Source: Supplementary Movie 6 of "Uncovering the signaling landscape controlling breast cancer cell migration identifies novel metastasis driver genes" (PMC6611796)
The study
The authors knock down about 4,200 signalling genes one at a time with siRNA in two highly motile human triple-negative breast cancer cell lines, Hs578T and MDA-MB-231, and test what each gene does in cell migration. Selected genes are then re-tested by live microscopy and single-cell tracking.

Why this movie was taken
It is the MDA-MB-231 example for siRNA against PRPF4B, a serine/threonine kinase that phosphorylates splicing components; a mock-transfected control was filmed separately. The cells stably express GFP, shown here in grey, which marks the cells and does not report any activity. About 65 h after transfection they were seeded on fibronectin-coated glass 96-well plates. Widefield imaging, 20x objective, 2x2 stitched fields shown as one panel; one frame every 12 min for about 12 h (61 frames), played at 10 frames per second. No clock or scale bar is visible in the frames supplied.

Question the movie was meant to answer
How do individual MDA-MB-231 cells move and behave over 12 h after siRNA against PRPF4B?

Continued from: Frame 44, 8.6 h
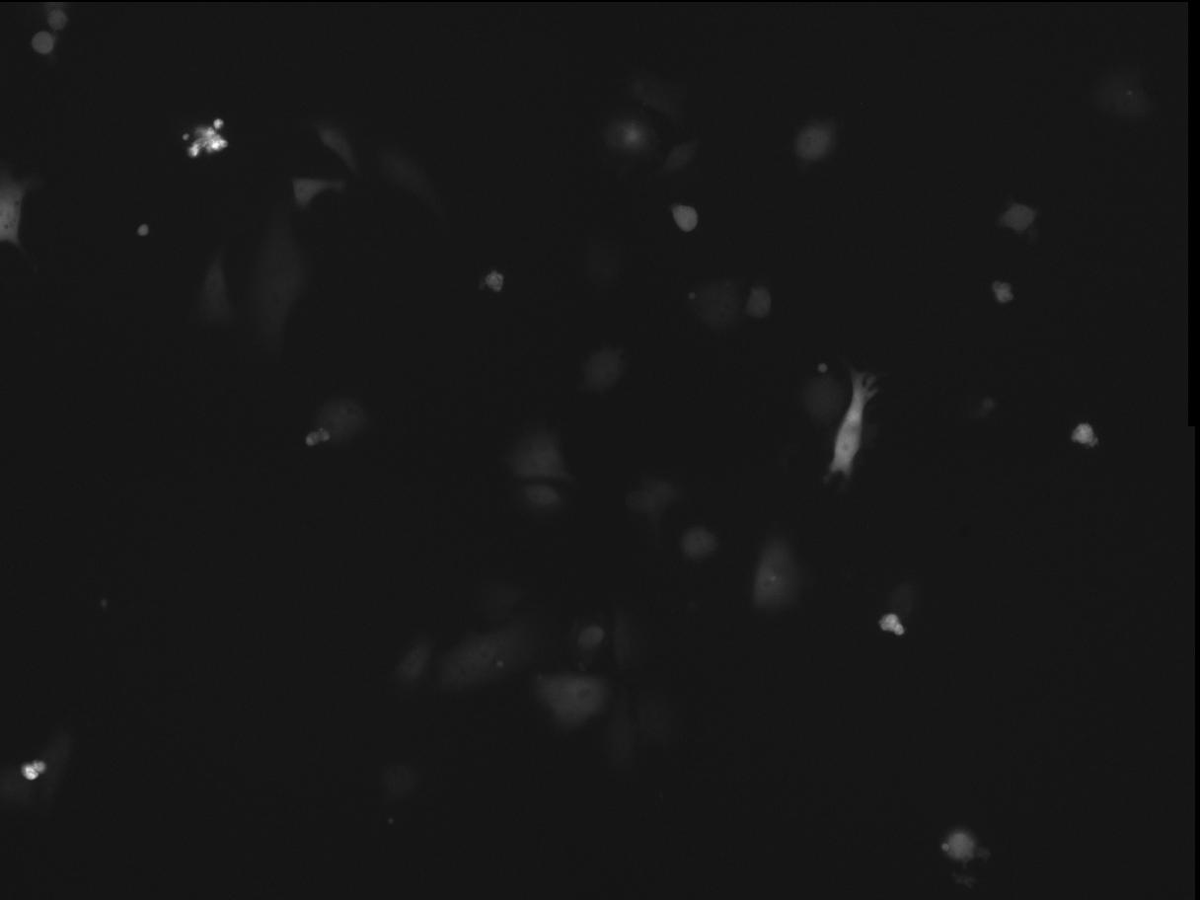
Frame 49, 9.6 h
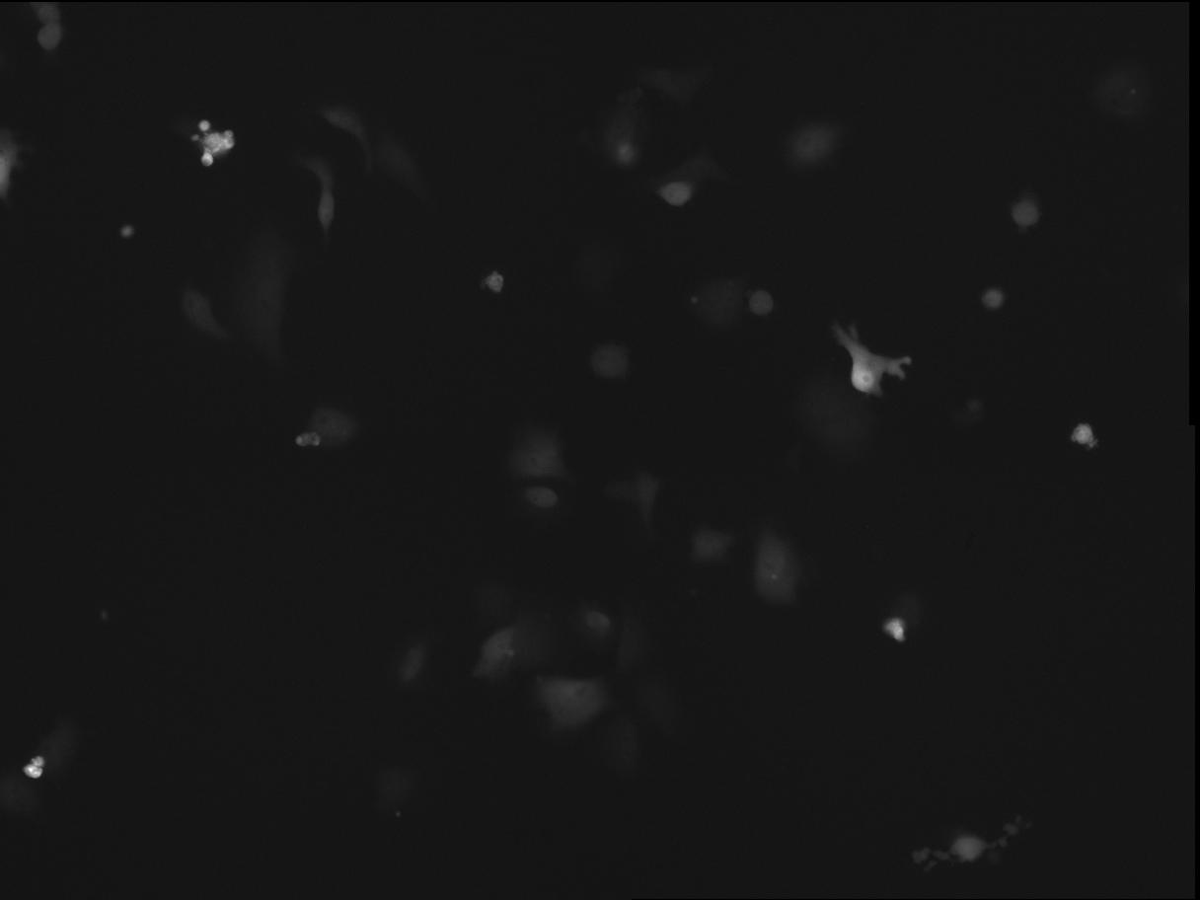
The bright cell completes a clear migration cycle, its largest advance in recent hours. Its front splits into two diverging branched arms by 9.2 h while the rear thins to a point. Between 9.4 and 9.6 h the tail snaps in and the body rounds up at the fork, having moved roughly half its former length. Slow stretching and then abrupt recoil fit stored actomyosin tension overcoming rear adhesions. Rear release thus seems the slow step in this cell, and the fork leaves its next direction unsettled.

Its neighbour spreads into a larger, dimmer disc, supporting respreading, and the small bright body beside it is gone by 8.8 h, so it was probably loose debris.

Near the lower edge of the field, a blebbing cell sends out beaded strings on both sides by 9.6 h. These resemble the beaded protrusions of apoptotic disassembly known from other cells, though fragmenting retraction fibres remain possible.

The small triangular cell draws out into a spindle, and one round cell becomes angular, so rounding there was reversible.

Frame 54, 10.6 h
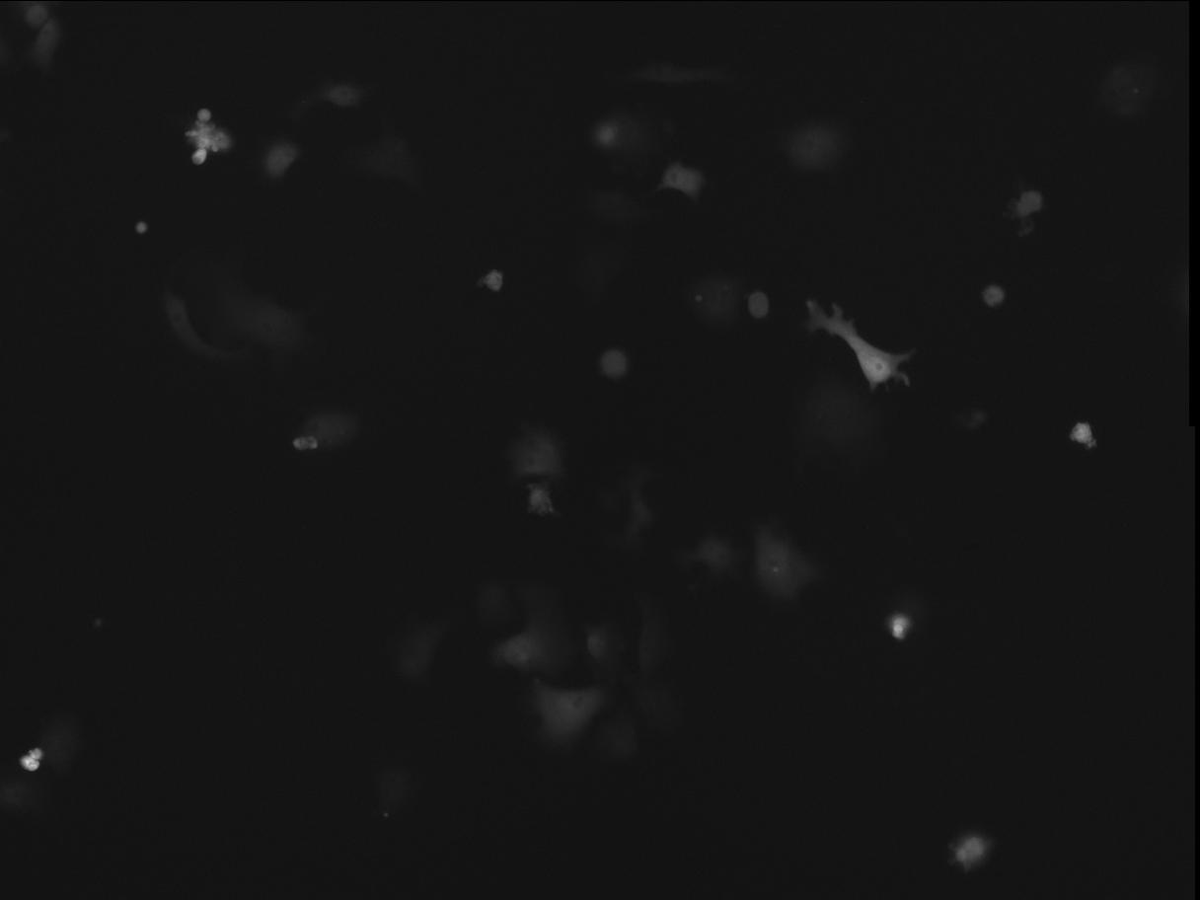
The bright cell leaves its fork unresolved and is pulled two ways. One arm lengthens steadily until about 10.0 h, yet the body shifts a short way toward the opposite arm, which shortens into a spiky, broad edge. Protrusion and traction still operate, but two adhesive fronts probably share the load, so the cell stretches instead of starting another cycle.

The blebbing cell near the lower edge draws out along its beaded strings at 9.8 h, then becomes a compact, short-spiked body by 10.4 h. The strings were therefore still attached and could be pulled in, so the cell has not yet come apart; whether it is alive remains open.

A small oval cell under a spread neighbour abruptly turns spiky, lobed and brighter between 10.0 and 10.4 h (no cells are visible in the frame between). This resembles the earlier abrupt collapses near 3 and 5.6 h, after which neither cell respread, so early death is as plausible as a contraction leaving retraction fibres. By contrast, a spindle near the large thin cell shortens, re-elongates across its old axis and shifts more than a compact body diameter, so effective crawling persists. The thin cell's lower neighbour curves around it again, supporting contact-dependent shaping.

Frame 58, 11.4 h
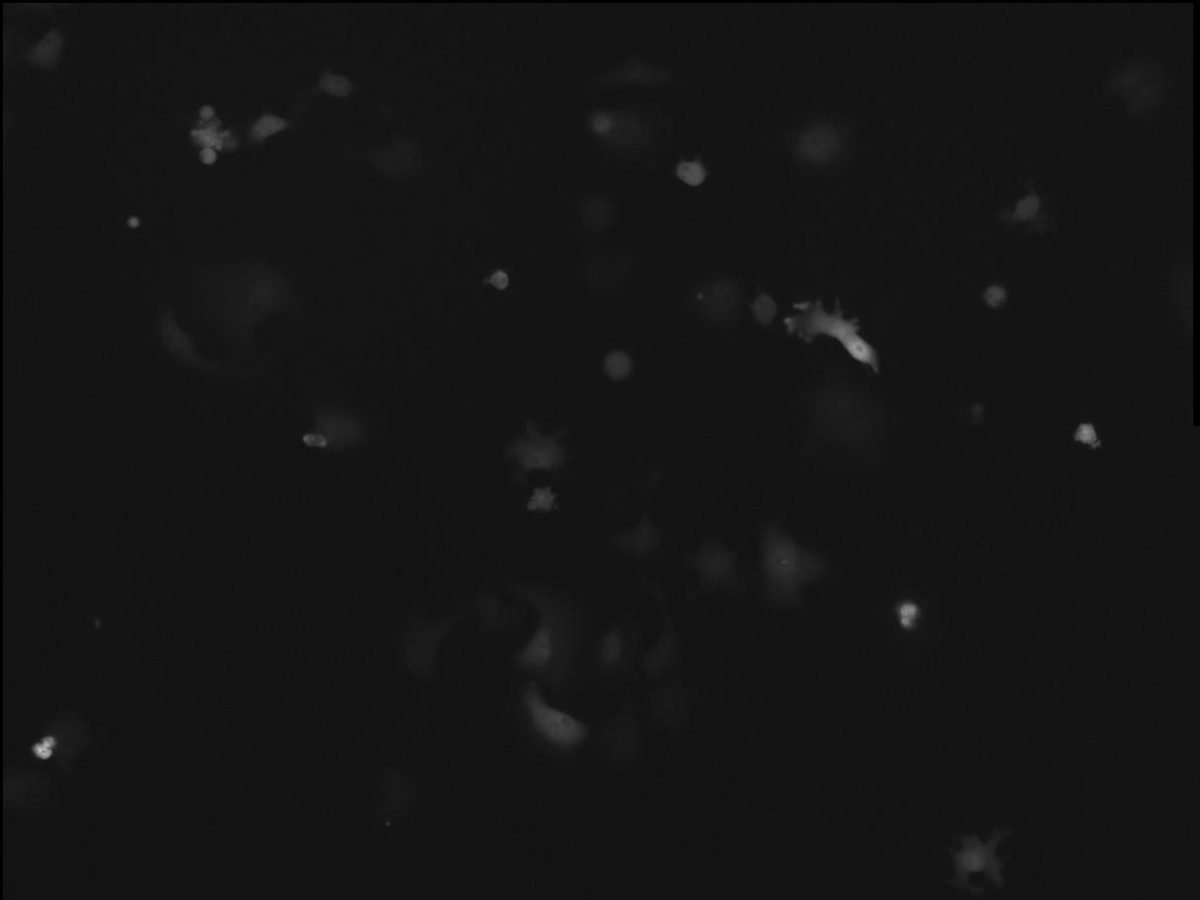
The bright cell resolves its two-way pull by reversing. The short, spiky edge that its body had been moving toward loses its projections between 10.6 and 11.0 h and narrows into a tail by 11.4 h, while the long arm broadens into a many-spiked front near the round neighbour. The body follows by roughly a quarter of its length, so the last interval's movement is partly undone. Losing adhesion on one side probably let the other front dominate; poor persistence, rather than lack of protrusion or contraction, again limits progress.

The compact cell near the lower edge smooths by 11.0 h, then by 11.4 h throws out thick, irregular arms in all directions around a bright core. Respreading is possible, but so sudden and symmetric an outburst from a cell that has blebbed for hours also fits the start of disassembly.

Lower in the population, a spread triangular cell becomes a crescent between 11.0 and 11.4 h, its concave edge facing a dark, rounded space. The brightest dead cluster loses about 30% of its GFP in this interval while other compact bodies keep theirs, suggesting that its membranes are leaking. A tailed cell above the centre retracts and compacts. Among the upper-left cells, a small one elongates and moves about one diameter, so motility still varies. The large thin cell's lower neighbour keeps its crescent, consistent with contact-dependent shaping.

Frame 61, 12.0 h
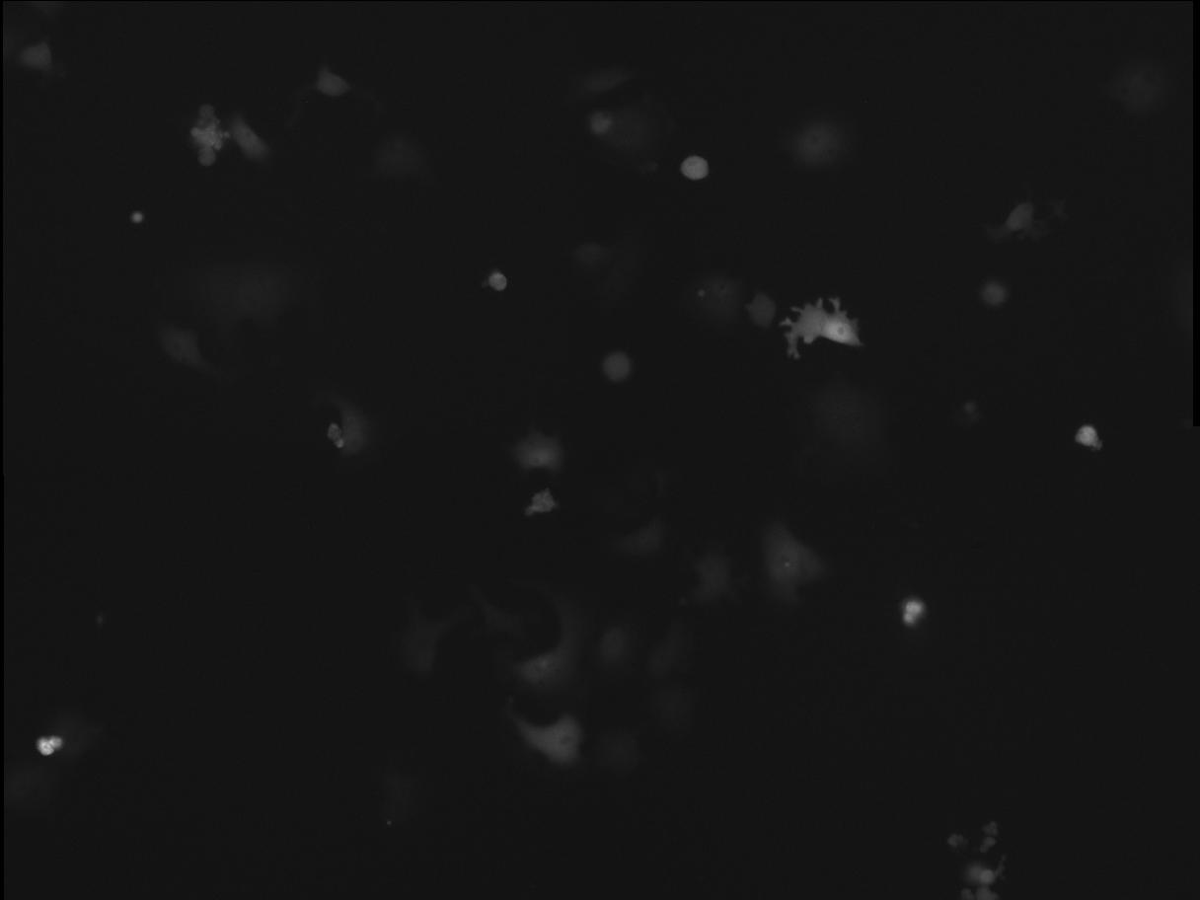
The bright cell ends by contracting rather than advancing. Its tail shortens mostly within the first 12 min, drawing the nucleus-bearing body forward by roughly a quarter of its former length, while the far edge of its branched front barely moves. Rear release therefore works, but push is probably scattered among many competing tips, leaving the cell short and fan-shaped.

The cell near the lower edge breaks up: its arms become beaded by 11.6 h, and by 12.0 h separate rounded bodies surround a shrunken core. Apoptotic disassembly now fits best, as when beaded strings shear into apoptotic bodies in other cells (PMC4490561), although GFP alone cannot prove it or link it to PRPF4B loss.

Other cells stay active. The small upper-left cell rounds, then elongates along a new axis, and a cell above the centre rounds up smoothly. Low in the population, two adjacent spread cells cup dark, rounded spaces with no detectable GFP, perhaps occupied by GFP-negative cells. Overall, these cells reshape and turn more than they travel; attributing that to the knockdown needs the control.

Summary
MDA-MB-231 cells crawl singly by cycling protrusion, adhesion to fibronectin, contraction and rear release. PRPF4B acts far upstream, through splicing, so any effect of its loss would probably be indirect. Here the cycle still runs but is often poorly coordinated. The bright cell first shortens (0–1.4 h), then turns and stretches into a spindle (by 4.2 h). A side process stalls it by 6.6 h, and it collapses its old axis by 7.4 h. Its best cycle follows: it elongates by 8.6 h, and its tail snaps in at 9.4–9.6 h. It then forks, partly reverses (11.4 h) and ends fan-shaped (12.0 h), about two and a half starting lengths from its origin. It is one of the farthest travellers: most others end less than about one cell width from where they began. Some cells collapse within 12 to 24 min into small, brighter bodies and never respread (about 3 h, 5.4–5.6 h, 10.0–10.4 h), whereas others respread (8.6–9.6 h). One long-blebbing cell fragments by 12.0 h.

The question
Individual cells mostly reshape nearly in place, while a few travel one or more body lengths in intermittent steps with frequent turns. Protrusions start readily, but competing fronts and slow tail detachment often limit progress, as the bright cell shows best (4.2, 7.4, 9.6 and 12.0 h). The central pair barely moves in 12 h, though its lower member collapses at 10.0–10.4 h. In the separately filmed mock control, roughly four times as many cells fill a similar field and they move much more: tracked the same way, typical net displacement over 3 h is about two to four times larger than here, and the cells' local arrangement changes far faster. This supports reduced motility in the siRNA condition. It is one movie of each, however, the densities differ greatly, links between crowded control cells are error-prone, and knockdown in each cell is unknown, so it does not prove that PRPF4B loss slows crawling directly. Work elsewhere is mixed, with PRPF4B depletion reported to increase migration of transformed breast cells (PMC8912934).

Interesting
1. Tail release looks rate-limiting in the bright cell: it stretches slowly, then recoils within about 12 min (9.4–9.6 h). Altered adhesion turnover or contractility could explain this. I am moderately sure of the behaviour, but not of its link to PRPF4B. Image paxillin and myosin light chain live, compare with control, and rescue with siRNA-resistant PRPF4B.

2. Several cells round up, yet I identified no clear division in 12 h, whereas the mock control shows unmistakable ones (a cell rounds, then splits into two equal daughters). Together with the low cell number and the abrupt collapses, this suggests reduced proliferation and some death, which would confound migration scores. Beaded fragments also occur in the control, so death itself is not specific to the knockdown. Confidence is moderate for few divisions and low for the cause. Add a histone reporter, a cell-cycle reporter and a caspase dye, with and without a caspase inhibitor.

3. Living cells mould themselves around other bodies. They become crescents beside neighbours (7.4 h) or around dark rounded spaces (12.0 h), and one stays against the lobed remnant of the cell that collapsed near 3 h from about 5.4 h to the end, curving around it at 12.0 h. Contact-limited protrusion is likely, though clearance of a dying cell is conceivable. I am fairly sure of the shapes and contact only. Use phase contrast, a membrane dye, a pH-sensitive label for dying cells and confocal sections.

